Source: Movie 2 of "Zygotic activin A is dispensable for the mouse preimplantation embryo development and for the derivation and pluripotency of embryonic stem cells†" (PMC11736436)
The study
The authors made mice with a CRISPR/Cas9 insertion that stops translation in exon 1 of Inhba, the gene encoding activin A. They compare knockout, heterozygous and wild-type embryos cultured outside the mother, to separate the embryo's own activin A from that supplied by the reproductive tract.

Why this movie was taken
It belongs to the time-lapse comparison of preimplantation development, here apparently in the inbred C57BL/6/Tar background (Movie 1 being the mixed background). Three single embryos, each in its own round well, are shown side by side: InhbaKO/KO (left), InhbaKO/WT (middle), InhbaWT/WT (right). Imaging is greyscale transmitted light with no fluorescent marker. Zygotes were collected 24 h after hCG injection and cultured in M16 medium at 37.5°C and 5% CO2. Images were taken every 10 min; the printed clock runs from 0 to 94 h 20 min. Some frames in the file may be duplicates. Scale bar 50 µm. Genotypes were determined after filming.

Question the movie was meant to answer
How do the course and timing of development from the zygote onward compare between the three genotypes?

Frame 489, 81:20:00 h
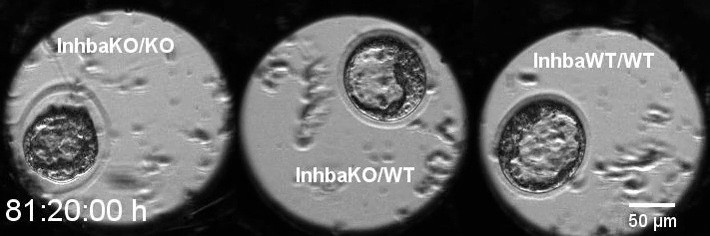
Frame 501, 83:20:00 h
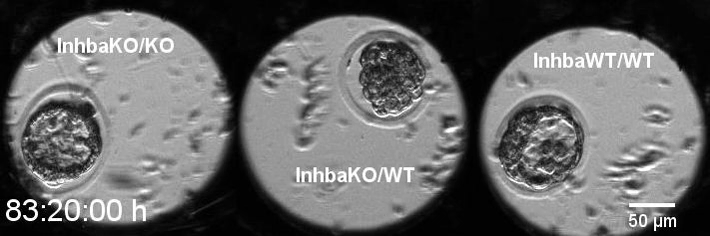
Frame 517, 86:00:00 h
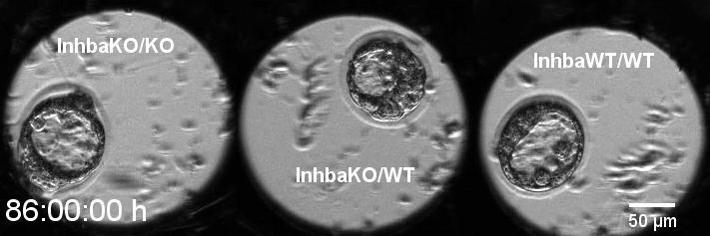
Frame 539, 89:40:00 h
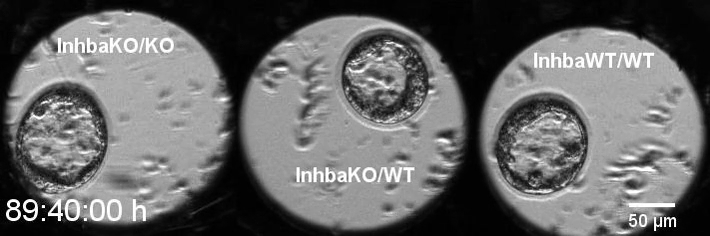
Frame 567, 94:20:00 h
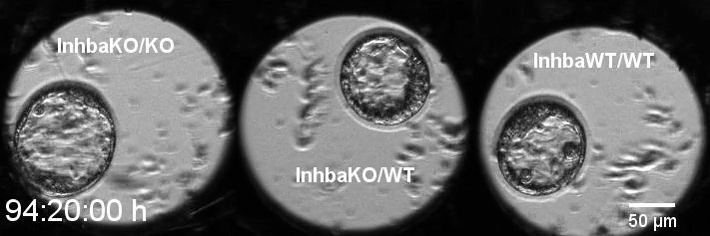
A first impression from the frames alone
Blastocysts in separate wells contract nearly together, twice. Seen: the heterozygote collapses at 83:10 and the wild type scallops at 83:20. All three then shrink between 90:40 and 91:00 while the wells and scale stay still. Known: cultured mouse blastocysts pulse individually as trophectoderm junctions leak and reseal. Inference: near coincidence across wells is not predicted by independent pulsing. It may reflect a shared trigger (temperature, CO2 or osmolarity change, handling) acting on embryos already close to a junctional tension threshold. The knockout, with the least expanded cavity at 83 h, did not contract in the first episode but joined the second once it filled its zona, which would fit a threshold. Chance remains possible with three embryos and few events.

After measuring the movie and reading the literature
Mouse blastocysts shrink within minutes of each other
In one film two of three mouse blastocysts in separate wells shrank within 10 minutes of each other, and about eight hours later all three shrank within 20 minutes, but with only six contractions and a second film that does not clearly repeat it, a shared disturbance cannot be told from coincidence.

Neither the cause of these contractions nor their repetition is established: no incubator log is available, no controlled step was applied, and the one other movie does not clearly repeat them.

A cultured mouse blastocyst fills with fluid, leaks, shrinks and refills. The first reader noticed embryos in separate wells doing this nearly together, twice. The contractions are real. The heterozygote shrinks abruptly at 83:10 and the wild type at 83:20, while the knockout keeps swelling: two of three embryos. At 90:40 the wild type shrinks, and at 91:00 all three do, within one ten-minute interval, the knockout only mildly, about 4% in area. Five of the six contractions after frame 470 fall in these two episodes; one is alone. The wells do not move and the light does not step. Background motion is unchanged at the two largest events but slightly raised at 501 and 545. Shared brightness noise suggests simultaneous filming, although position jitter in this movie does not confirm it.

Do they contract together for a reason? Sliding the events at random gives fewer than one close pair where four are seen, p about 0.003 to 0.005 at the middle threshold and 20-minute window, but from 0.003 to 0.22 across settings. These figures are flattering: the episodes were chosen before testing, and embryos that empty together and refill alike may well empty together again. Between large events, the embryos' size changes are almost uncorrelated, and on raw motion the knockout is not tied to either partner.

In the mixed-background movie only two of six contractions are paired, the heterozygote at 539 and the knockout at 540; four are alone (p 0.10 to 0.82). The wild type jumps in position at 538, without visible shrinking. A looser motion test gave p 0.045.

I favour independent contractions falling close together, about 54%, over a shared disturbance in a standard incubator, about 38%. Staggered onsets, reversed order and the weak second movie count against a common trigger; the triple contraction at 91:00 counts for it. The tension threshold rests on one embryo that had also contracted earlier, when smaller, so it is possible but unsupported.

The paper passages, Figure 2 and supplement captions I read do not mention contraction; the Fig. S1 image was not opened. Collapse of single mouse blastocysts is known (PMC5383253). What is left as new is closeness in time across wells in one movie. Scoring all wells of the dish against incubator logs would decide it.

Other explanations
1) A shared physical disturbance of the dish (door, temperature, CO2, vibration), about 38%. For: main-movie clustering, 3 of 3 embryos shrinking at frame 547, the jump-collapse-contraction sequence at 538-540 in Movie 1, slightly raised debris motion at 501 and 545, and a recorder inside a standard incubator. Against: Movie 1 contraction timing no better than chance, 1 of 3 embryos unaffected in episode 1, staggered onsets, no position or light step, and stated constant conditions. Untested: no logs.
2) A tension threshold on top of rival 1, about 12% and included in its 38%. For: KO/KO was still filling at 83 h and joined at 91 h when it filled its zona. Against: 1 embryo, a mild event, and the same embryo contracted at frames 451 and 461 when smaller. Untested.
3) Chemical signalling between embryos, about 4%. For: multiwell dish with 30 microlitre drops. Against: order reverses between episodes. Untested.
4) Imaging or assembly artefact, about 4%. For: main-movie position jitter does not show shared motion between wells, so separate filming is not strictly excluded. Against: shared brightness noise, still wells, and contraction visible in cell outlines.
5) Inhba genotype: one embryo per genotype, not testable.

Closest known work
Nearest paper opened: PMC5383253 (passages on collapse and contraction), time-lapse of individually monitored mouse blastocysts. Same: abrupt collapse of cultured mouse blastocysts, called already recognised inside the zona; it cites Niimura 2003 on mouse blastocyst contractions, which I did not open. Differs: the passages read do not deal with timing between embryos. Left as new: only the closeness in time across wells, seen in one movie. PMC6912163 (opened): no match for collapse, contraction or oscillat. Not opened, search openings only: PMC6993169, PMC6993166, PMC10546075, PMC11247853 (human blastocyst collapse as a property of the embryo); PMC7139228 (culture dishes cool outside incubators, a possible trigger); PMC8350438 (signalling between embryos in shared wells). My searches returned no report of synchrony across wells, but they cover titles and abstracts of open papers only.

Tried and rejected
Boundary tracing: the first two versions mis-segmented; the third is usable for KO/KO at 544-549 and WT/WT but often follows the zona in KO/WT, so optical-flow strain replaced area. Raw frame-difference peaks also count rotation and displacement; on them clustering was p 0.030 (main) and 0.045 (Movie 1). Movie 1 WT/WT frame 538 (flow strain -0.15) was excluded as a jump with unchanged diameter; that was my judgement and lowers Movie 1 clustering. Movie 1 background motion is raised in the KO/KO well at 540 (z 5.7), but also at many frames without paired contractions (524-529, z 4-15), so it was not taken as a trigger. Similar clock times near 83 h in both movies were noticed and not pursued: times of day are unknown. Merging window, thresholds and start frame were chosen after seeing the events.

